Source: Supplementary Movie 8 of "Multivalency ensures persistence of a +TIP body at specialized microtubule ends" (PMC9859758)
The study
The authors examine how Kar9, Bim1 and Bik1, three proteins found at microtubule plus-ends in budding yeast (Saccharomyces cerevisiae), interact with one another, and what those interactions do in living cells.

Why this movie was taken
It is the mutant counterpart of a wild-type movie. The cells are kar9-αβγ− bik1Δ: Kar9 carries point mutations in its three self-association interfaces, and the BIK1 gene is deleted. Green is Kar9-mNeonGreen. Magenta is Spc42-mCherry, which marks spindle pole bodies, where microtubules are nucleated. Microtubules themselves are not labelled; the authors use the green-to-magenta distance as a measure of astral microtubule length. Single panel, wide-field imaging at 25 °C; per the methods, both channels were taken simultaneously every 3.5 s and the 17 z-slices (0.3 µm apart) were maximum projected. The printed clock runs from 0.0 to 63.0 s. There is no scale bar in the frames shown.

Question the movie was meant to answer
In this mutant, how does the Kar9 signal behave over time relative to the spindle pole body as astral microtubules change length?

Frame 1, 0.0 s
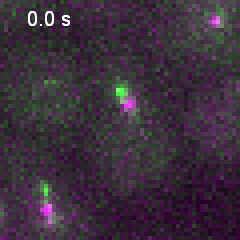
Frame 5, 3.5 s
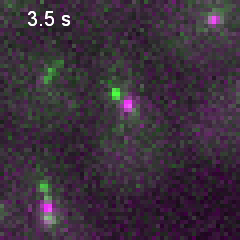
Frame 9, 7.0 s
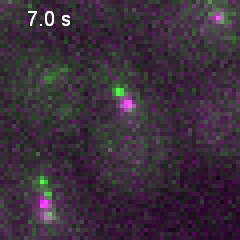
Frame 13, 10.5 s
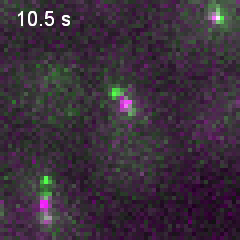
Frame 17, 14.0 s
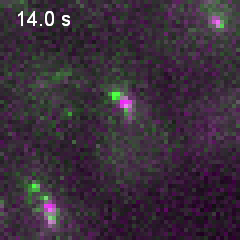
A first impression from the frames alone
Kar9 focus and near pole move sideways in opposite directions, like a lever with its fulcrum between them. Seen by eye: when the outer Kar9 focus is displaced to one side, the near Spc42 pole is usually displaced to the other, and both tend to return together (clearest at 14.0, 21.0, 45.5 and 56.0-59.5 s; 42.0 s is an exception). The focus covers roughly twice the sideways range of the pole. Pivoting at a fixed pole would leave the pole still, rigid rotation about the nuclear centre would usually carry both the same way, and a pull on the tip should draw the pole toward it. Inference: the astral microtubule may be held partway along, closer to the pole than to the tip, for example by passing through the bud neck or touching the cortex there. The notes describe swings in single steps, but not this pattern across the movie. It would also explain why the spindle axis tilts against the microtubule.

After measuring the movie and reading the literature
Yeast spindle pole loosely counter-moves against microtubule tip
In 2 of 4 yeast cells measured, one in each of two movies, the spindle pole tends to sit sideways on the opposite side from the Kar9 spot at its microtubule's end, but the link is loose and does not show a rigid, fixed pivot along the microtubule.

A yeast spindle is steered by astral microtubules that run from a spindle pole toward the bud and carry Kar9 near the tip. The first reader saw tip focus and near pole swing to opposite sides in the lower-left mutant cell, and proposed a lever with a fulcrum partway along the microtubule.

Count first: opposite sideways positions occur in 2 of 4 cells measured, this one and the Movie 9 cell. The wild-type cell of Movie 7 lacks them (r = +0.15) and the middle cell of this movie does not show them clearly (raw r = +0.61, detrended -0.60, n = 11). So this is neither universal nor shown to be a mutant trait.

In this cell tip and pole are anticorrelated across the microtubule axis: r = -0.59, permutation p = 0.001, p = 0.005 allowing for slow wander. When both are clearly displaced they lie on opposite sides in 8 of 9 frames, both halves of the movie agree, and dropping the reader's five example frames leaves r = -0.60. Drift and bleed-through would act the other way. 

Against it: in raw image x the effect is weaker and vanishes without those frames; step-by-step opposition is not significant (r = -0.30); the two largest steps go the same way; unrelated poles can correlate with this pole by as much; and Movie 9 reverses sign in its short early and late segments.

The fulcrum is the weaker half. A rigid fulcrum would give r near -0.98 and a nearly still point (0.05-0.10 px) on the tip-pole line; the stillest point moves 0.37 px. Its position is close to what unrelated motions of these sizes would give. In Movie 9 the pivot is nearer the pole than the drawn neck; in Movie 7 the microtubule passes the drawn neck without the effect. Whether this cell's microtubule touches neck or cortex cannot be tested here, since neither is labelled and no neck is resolvable.

No fulcrum is required: in theory, a lightly loaded rod pushed sideways at its tip recoils at its base, with slopes like those measured only if the pole carries little drag. A second Kar9 focus beside the pole at 56-63 s may explain that episode. These causes are inferred.

The paper plots only length and intensity. PMC3983083 established Kar9-driven pivoting, modelled about a fixed point. What is left is a modest counter-motion of the pole in 2 of 4 cells. 3D stacks with labelled tubulin and a neck marker, in many cells, would decide between recoil, intermittent contact and chance.

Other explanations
1. Rigid lever at the bud neck (about 8%). For: sign of the correlation; least spread is below the shuffled null (0.37 vs 0.56 px, p = 0.002; Movie 9 0.36 vs 0.48, p = 0.004), so tip and pole are not simply independent. Against: spread 4-7 times that of a rigid lever; in Movie 9 the best pivot is 0.12-0.37 um from the pole while the neck in the authors' outline is, by eye, about 0.7-0.85 um away; in Movie 7 the microtubule passes the drawn neck without the effect. In this cell the neck could not be located, so its own neck is untested.
2. Intermittent or sliding contact, or bending, partway along (about 17%). For: would give a loose lever; an intermediate green focus at 14.0 s. Untested: no cortex or tubulin marker.
3. A second microtubule pulling the pole (about 15%). For: at 56.0-63.0 s another Kar9 focus lies left of the near pole as the pole moves left. Against: without 56-63 s r is still -0.44, p = 0.028; does not explain 14.0 s or Movie 9.
4. Chance in short series with a slowly wandering pole (about 10%). For: pole autocorrelation 0.46, unrelated poles correlate at -0.58, pattern picked after viewing, 2 of 4 cells only. Against: tip autocorrelation 0.04, AR(1) p = 0.005, both halves of the movie agree, repeat in Movie 9.
5. Imaging artefact: drift and bleed-through would give a positive correlation; unmixing changes nothing. Unlikely.

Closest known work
Nearest: PMC3983083 (opened, read in part). Same: budding-yeast astral microtubules pivot about the spindle pole within seconds, 4 times faster with Kar9; spindle rotation and translation toward the bud also reported. Different: angles are taken relative to the spindle and the rod is modelled with one end jointed to a FIXED point; no tip-pole anticorrelation in the passages read. Left as new: only that the pole itself tends to sit opposite the tip, in 2 of 4 cells. 
PMC7895971 (opened, search-word passages): 3D pole and Kar9 tracking for alignment; no lever in those passages. 
PMC4887205 (opened, search-word passages): cytoplasmic microtubules continuously interact with the bud neck before anaphase, so neck contact is known; no counter-motion there. 
PMC6533735, PMC4863148 (openings only): pivoting in fission yeast.

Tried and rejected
Far pole: too dim for trust (amplitude 44 at 45.5 s); its correlation with the tip is -0.60 here and +0.38 in Movie 9, so the two cells disagree on spindle motion and this counts against one common mechanism. The tip fit at 38.5 s jumped to the pole and was corrected. The first Movie 7 tracker failed at several points and was redone with bounded fits. Neck from background width in this cell: not resolvable. Drift, bleed-through, repeated frames: tested, not the cause. My earlier draft said the effect depended on the reader's chosen frames; that holds only for raw image x, and a check shows it does not hold perpendicular to the microtubule.

